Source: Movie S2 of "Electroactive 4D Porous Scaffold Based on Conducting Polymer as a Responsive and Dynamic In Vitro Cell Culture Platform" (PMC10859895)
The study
The authors make a porous polymer scaffold (polyHIPE) functionalized with the conducting polymer PEDOT, seed human fibroblasts on it, and test it as a cell culture platform that can be stimulated electrically under a confocal microscope.

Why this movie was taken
To follow scaffold and cells together, live, during stimulation. Red fluorescent human dermal fibroblasts (red TTFLUOR HDF, red) were seeded and left 3 h before filming. Grey is the scaffold surface topography; the dark holes are its voids and interconnections. A two-electrode setup in complete culture medium alternated the potential difference (±1.5 V, 90 s per oxidation or reduction step, 3 cycles, 9 min in all). Each frame is a 3D view of a 40 µm confocal z-stack (20x objective), with stacks 30 s apart. The printed clock appears to be min:s; the usable frames run from 00:00 to 02:30. The axes are in µm, and the field is about 320 µm wide.

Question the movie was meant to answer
During electrical stimulation, what happens, if anything, to the scaffold and its pores, and to the shape, position and attachment of the cells?

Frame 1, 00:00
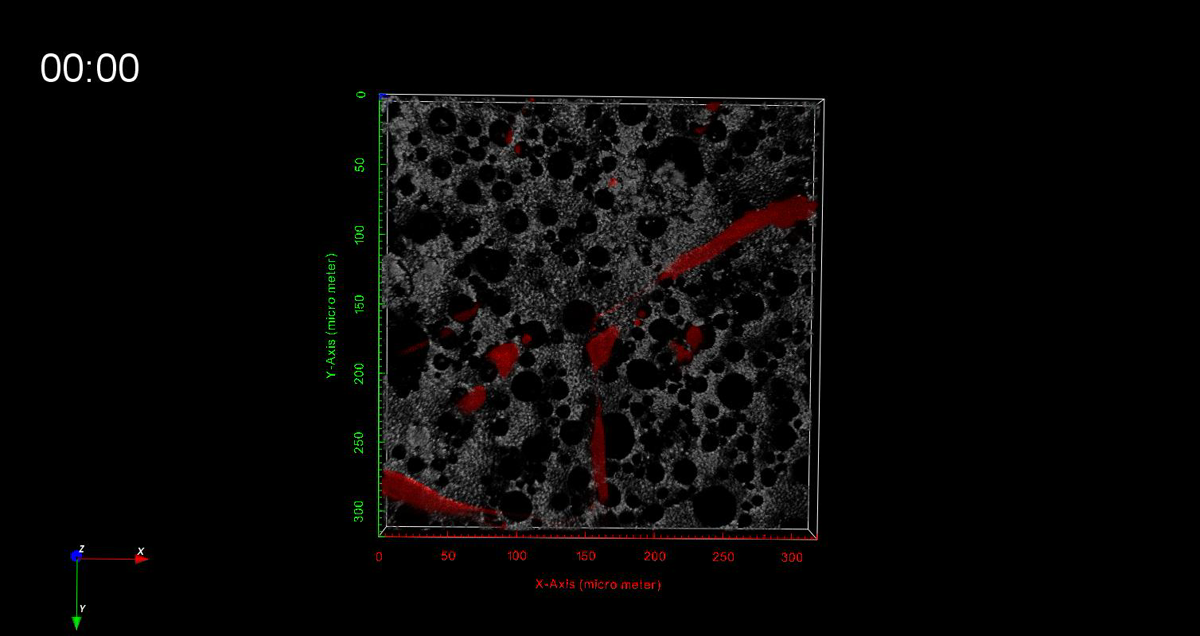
The system pairs living dermal fibroblasts with an electroactive substrate. Fibroblasts normally hold a matrix through integrin adhesions, probably formed here on serum proteins adsorbed to the scaffold, and pull on it with actomyosin, so their shape reflects both grip and contractility. PEDOT is a mixed ion and electron conductor: in other work, oxidation and reduction drive ions and water in or out of the polymer, which can change its volume, surface charge and wettability. The ±1.5 V steps therefore test whether the scaffold swells or shrinks, and whether the cells stretch, retract or detach in response, directly or through the local ionic environment.

At the start, three hours after seeding, several fibroblasts have already spread and polarized. One extends well over 100 µm and tapers into a thin process ending near a compact, angular cell at mid-field; another, about 70 µm long, lies along the rim of a large void, which suggests that the solid walls offer its footholds. Smaller rounded or angular bodies are probably less-spread cells, or parts of cells dipping into pores. The voids, from a few to roughly 30 µm across, are open and sharply bounded. The red label shows cell bodies, not adhesions, so attachment is inferred from shape.

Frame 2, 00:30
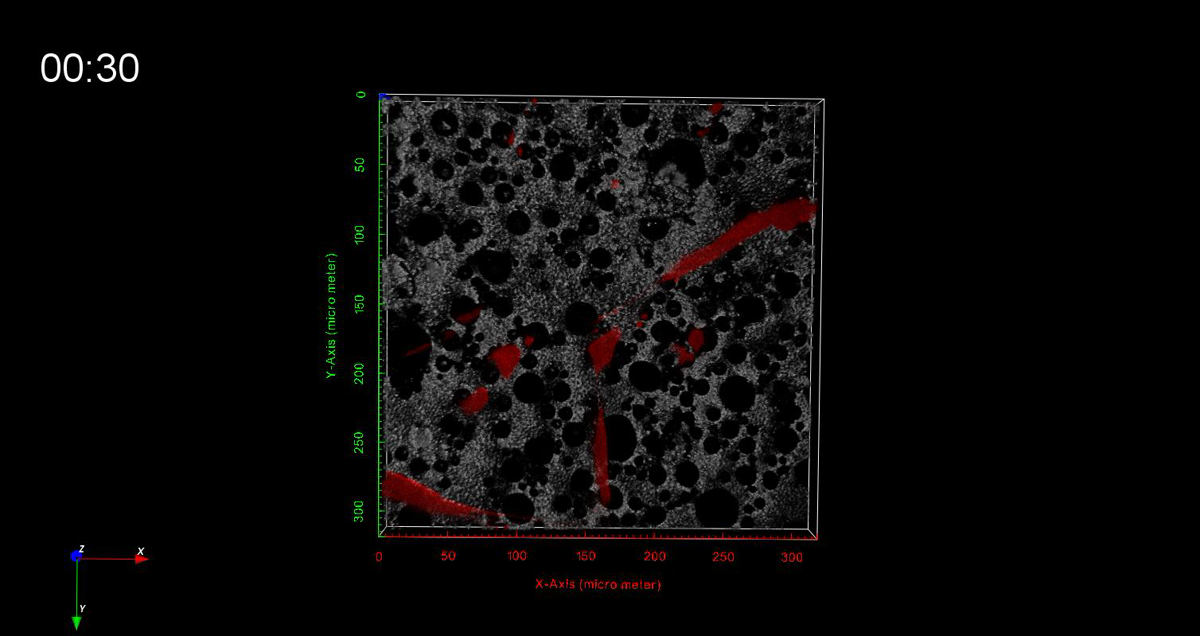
The fibroblasts keep their grip while the scaffold beneath them begins to change, in what is probably the first third of the opening 90 s voltage step if stimulation began at clock zero. The long polarized cell, the angular mid-field cell and the spindle cell on the void rim keep their outlines, with no rounding, retraction or new protrusion. Cells and neighbouring voids have shifted together by about 2 µm, diagonally, and the cells slip less than about half a micrometre against the polymer. Focal or stage drift could produce this, as could bulk movement of the scaffold.

The scaffold signal rises by about 11% across the field, and faint reflections appear on the floors of several voids, while the fibroblast label stays within about 2%. The change therefore belongs to the polymer rather than to the illumination of everything. PEDOT alters its light reflection when its redox state changes (PMC7794756), but a surface rising further into the sampled depth, by swelling or drift, would look similar. Void diameters and spacing are unchanged to about 1% or better, so any swelling in the plane is too small to see here. Fibroblasts typically crawl about 1 µm per minute or less, so 30 s tests for abrupt detachment or contraction, not migration.

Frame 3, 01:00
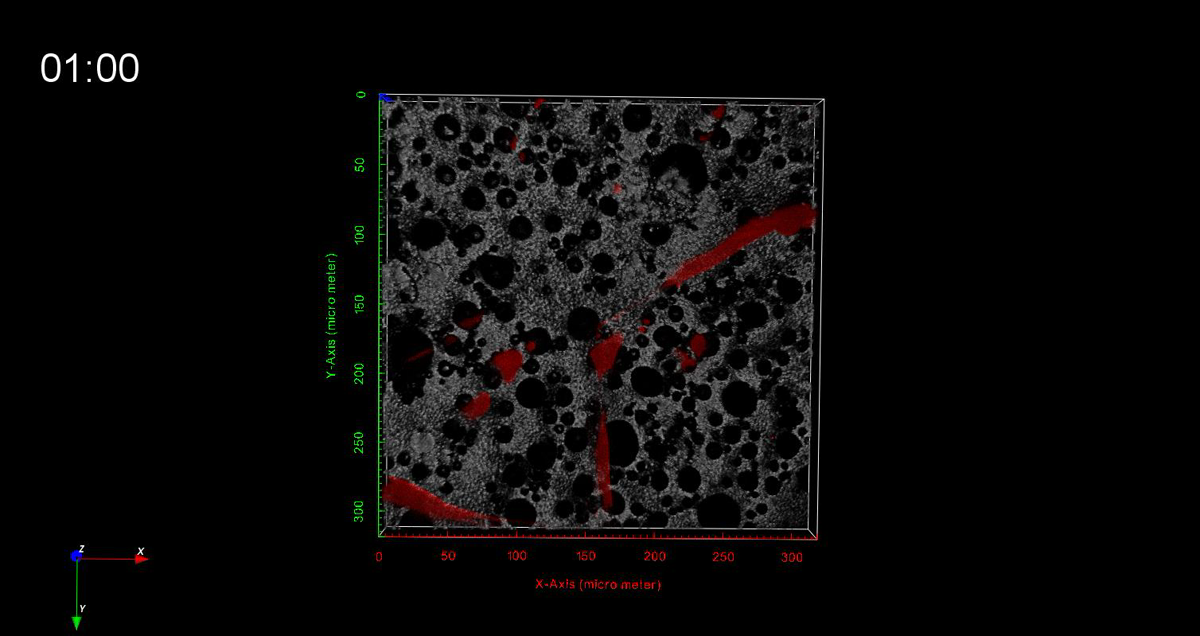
The fibroblasts still hold their spread shapes, so their adhesions and internal tension probably stay balanced two-thirds of the way into the first voltage step, if it began at clock zero. Cells and neighbouring voids have moved together by roughly 4 µm, mainly toward the lower edge, and are now about 6 µm from where they began. The spacing between the angular mid-field cell and the void beside it is preserved, so the scaffold carries its cells; they are not crawling. Stage or sample drift could do this, and so could swelling or bending of the whole scaffold, which can displace one region without stretching it locally: void spacing across the field stays within about 0.2%.

The polymer keeps brightening, to about 27% above the start, in every part of the field, and the void floors reflect more strongly, while the fibroblast label is almost unchanged. Progressive redox change in PEDOT, or a surface still rising into the sampled depth, fits better than a change of illumination.

The long cell's thin process still reaches the void above the angular cell, so it has not withdrawn. A faint strand also runs between the angular cell and the spindle cell on the void rim; they may be touching neighbours or parts of one cell following uneven relief. Slight outline changes in the small left-hand and branched bodies are too small to call retraction.

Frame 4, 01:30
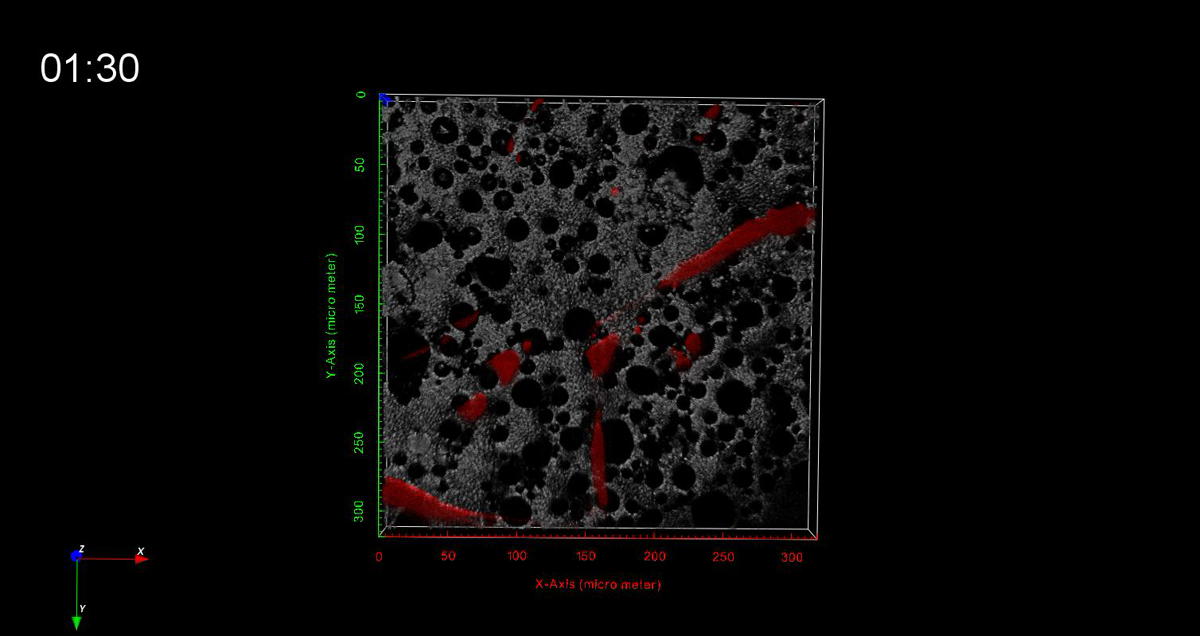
The fibroblasts remain anchored at 01:30, when the first 90 s step should end, assuming it began at clock zero. The long cell, the angular mid-field cell and the spindle cell on the void rim move about 3 µm with their neighbouring voids, this time mostly toward the left edge, undoing the earlier sideways shift, and they keep their outlines. The long cell's thin process still reaches the void above the angular cell, so its tension and grip have probably not failed.

The voids stay open, but the scaffold pattern is now slightly compressed: widely separated voids lie about 1% closer together along one axis and 0.6% along the other, and individual voids measure roughly 3% smaller, near the limit of what can be resolved. Shrinkage of the PEDOT-coated scaffold as ions and water leave would fit. So would a surface sinking several micrometres away in the perspective view, or movement while the stack was being collected; the unequal axes and slight shear argue against a simple change of scale.

The rise in scaffold signal has reversed. It falls by about 10% from its 01:00 level, most strongly in the lower right corner, where the loss is over 20%, but stays above its starting level overall. That unevenness favours a surface tilting or sinking out of the sampled depth over a purely optical redox change, expected to be more widespread. Because the stack is dated to the expected polarity switch, it may already include the first effect of the reversed voltage. A recovery of spacing afterwards would favour electroactuation.

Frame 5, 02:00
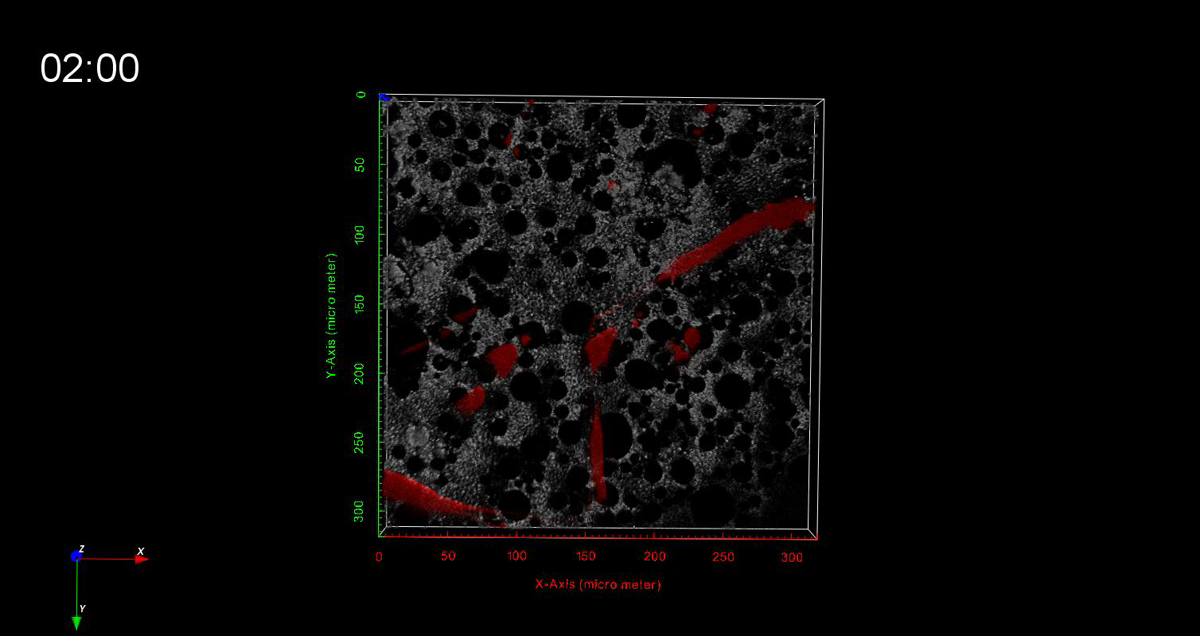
The fibroblasts stay spread and attached through what should be the first 30 s after the polarity switch, so reversing the voltage does not trigger rapid contraction or release. The long cell, the angular mid-field cell and the other bodies move about 4-5 µm toward the upper edge along with their neighbouring voids, keeping their places on the polymer to within about half a micrometre. The thin process still spans to its void.

This motion almost completely reverses the earlier excursion, bringing the field back to within about 1 µm of where it started. Void diameters return to within about 1% of their starting size, and the compressed spacing begins to recover: the larger contraction eases from about 1% to 0.6%, the smaller one by only about 0.1%. A partial reversal soon after the expected switch is what electroactuation predicts, although a return of the stage and focus could imitate it.

Scaffold signal falls by a further fifth, to about 7% below its starting level, this time almost equally in all parts of the field, while the fibroblast label stays steady. The reflections on the void floors have also gone. A widespread loss confined to the polymer fits a redox-driven optical change in PEDOT, a surface sinking out of the sampled depth, or both.

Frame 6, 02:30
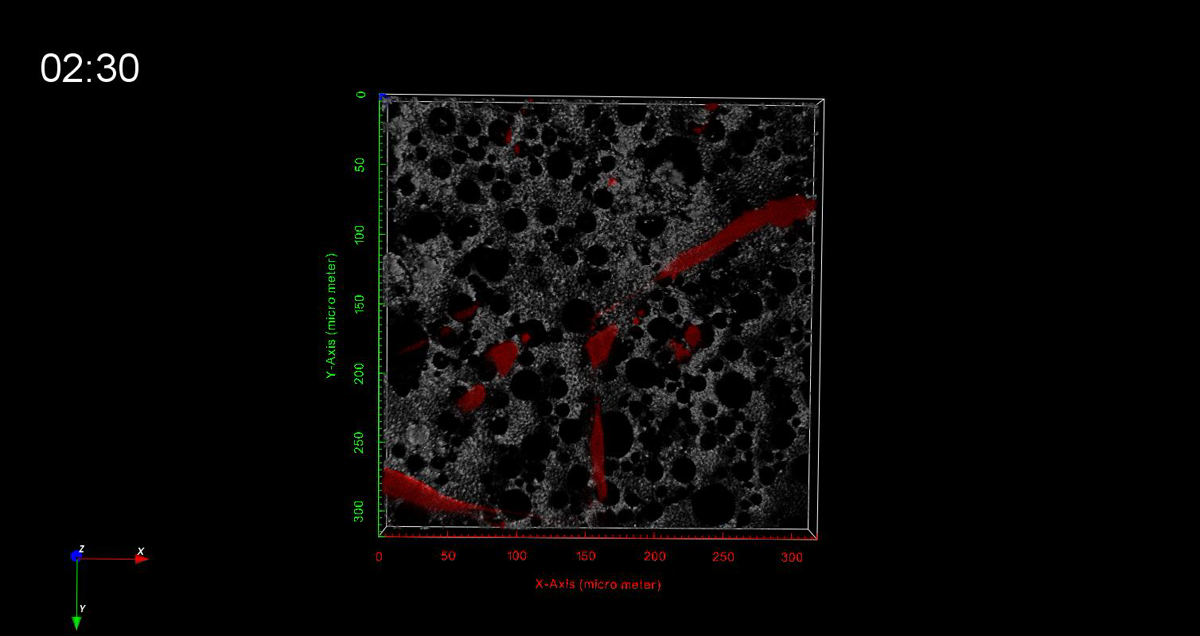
The fibroblasts stay spread and anchored through what should be the first minute of the reversed voltage step, with no sign of a delayed contraction or release. The long cell's thin process still spans to its void, and the angular mid-field cell, spindle cell and smaller bodies keep their places on the polymer to within about 0.6 µm of the start. Cells and scaffold move together by only about 1 µm.

The scaffold appears to be settling into its reversed state. Its shared motion has nearly stopped about 1 µm from the starting position, the spacing between distant voids has relaxed to within about 0.2% of its original value, and void diameters match the start. Scaffold signal is steady at about 6% below its starting level, except in the lower right corner, which regains part of what it lost. Position, spacing and void size have thus all gone out and come back on roughly the timescale of the two voltage steps. A redox-driven displacement that relaxes after the switch explains this more economically than drift that happens to retrace its path, but one excursion without a recorded voltage cannot settle it.

Across these 2.5 minutes, the pores stay open and the cells remain attached, riding on a scaffold that moves several micrometres beneath them. Slower migration, adhesion remodelling, viability and the remaining cycles are not tested here, and subtle electrical effects cannot be excluded without an unstimulated control.

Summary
Dermal fibroblasts grip a matrix through integrin adhesions and pull on it with actomyosin, so their outlines report the balance of grip and tension. Their substrate here is PEDOT, which in other work exchanges ions and solvent during redox switching and changes volume (PMC8348298).

At 00:00, three hours after seeding, several cells were already elongated, one of them well over 100 µm long with a thin process, alongside smaller, less-spread bodies. From 00:00 to 01:00, probably most of the first voltage step, the scaffold signal rose by about 27% and cells and voids moved together about 6 µm, sideways and toward the lower edge. At 01:30, the expected polarity switch, the sideways motion reversed, the signal began to fall, and void spacing was up to 1% closer, with voids perhaps 3% smaller. At 02:00 the field moved 4-5 µm back toward the upper edge and the signal fell below its starting level. By 02:30 position and spacing had nearly recovered. No cell rounded, retracted or detached, and the fibroblast label stayed almost constant.

The recording continues to a printed 09:00, and the same excursion in position, spacing and scaffold signal repeats twice more, every 3 min, the length of one applied cycle. The scaffold is back within about 1 µm of its starting position at 03:00, 06:00 and 09:00.

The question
Probably, the scaffold moves with the voltage and the cells ride on it. The motion is reversible, about 6-8 µm in the plane per cycle, and accompanied by a scaffold signal that rises by roughly 27-34% in one half-cycle and falls in the other. Three repeats at the expected period make random drift a poor explanation; the residual drift is only about 0.5 µm per cycle. Comparing 01:00 with 02:00 shows the excursion best, and 00:00 with 02:30 the recovery. The pores stay open. Their 3% change in size at 01:30 is near the measurement limit, and with the 1% change in spacing may include movement in depth. Whether the signal change is optical, a shift of the surface in depth, or both, is not separated.

The fibroblasts keep their shape and hold their place on the polymer, with no lasting slip beyond about 0.6 µm among the cells tracked, and no rounding or release is seen by 09:00. Attachment is inferred from shape and shared motion. Viability and slower responses are not covered; the voltage is not recorded in the movie, and there is no unstimulated control.

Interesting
First, the scaffold's displacement, spacing and signal trace the same loop three times at the cycle period. I read this as electroactuation, probably the scaffold swelling or bending as a whole, with moderate to high confidence that it follows the voltage and low confidence in its geometry. In the paper's other scaffold movie, filmed under a gentler alternating potential, the signal also rises and falls repeatedly while different pore walls enter and leave the plane. A recorded voltage trace, fixed beads beside the scaffold, depth sections and a no-voltage control would decide.

Second, attached fibroblasts are carried back and forth by several micrometres in each 3 min cycle, without visible rounding or release. The local strain they feel is probably 1% or less, so this may be a gentle mechanical stimulus added to the electrical one. Confidence is low that it matters to the cells. Paxillin dynamics or YAP localization, compared with passively moved scaffolds, would test it.

Third, red bodies lie along void rims, and some to the left appear across or inside voids. Faint strands also link the long cell's tip region, the angular cell and the spindle cell. Fibroblasts may follow pore edges, bridge gaps or begin entering pores, and the linked bodies may be neighbours or one cell partly hidden by relief. Confidence is moderate for rim association and low for the rest. Depth sections with actin, membrane and nuclear labels would separate these.

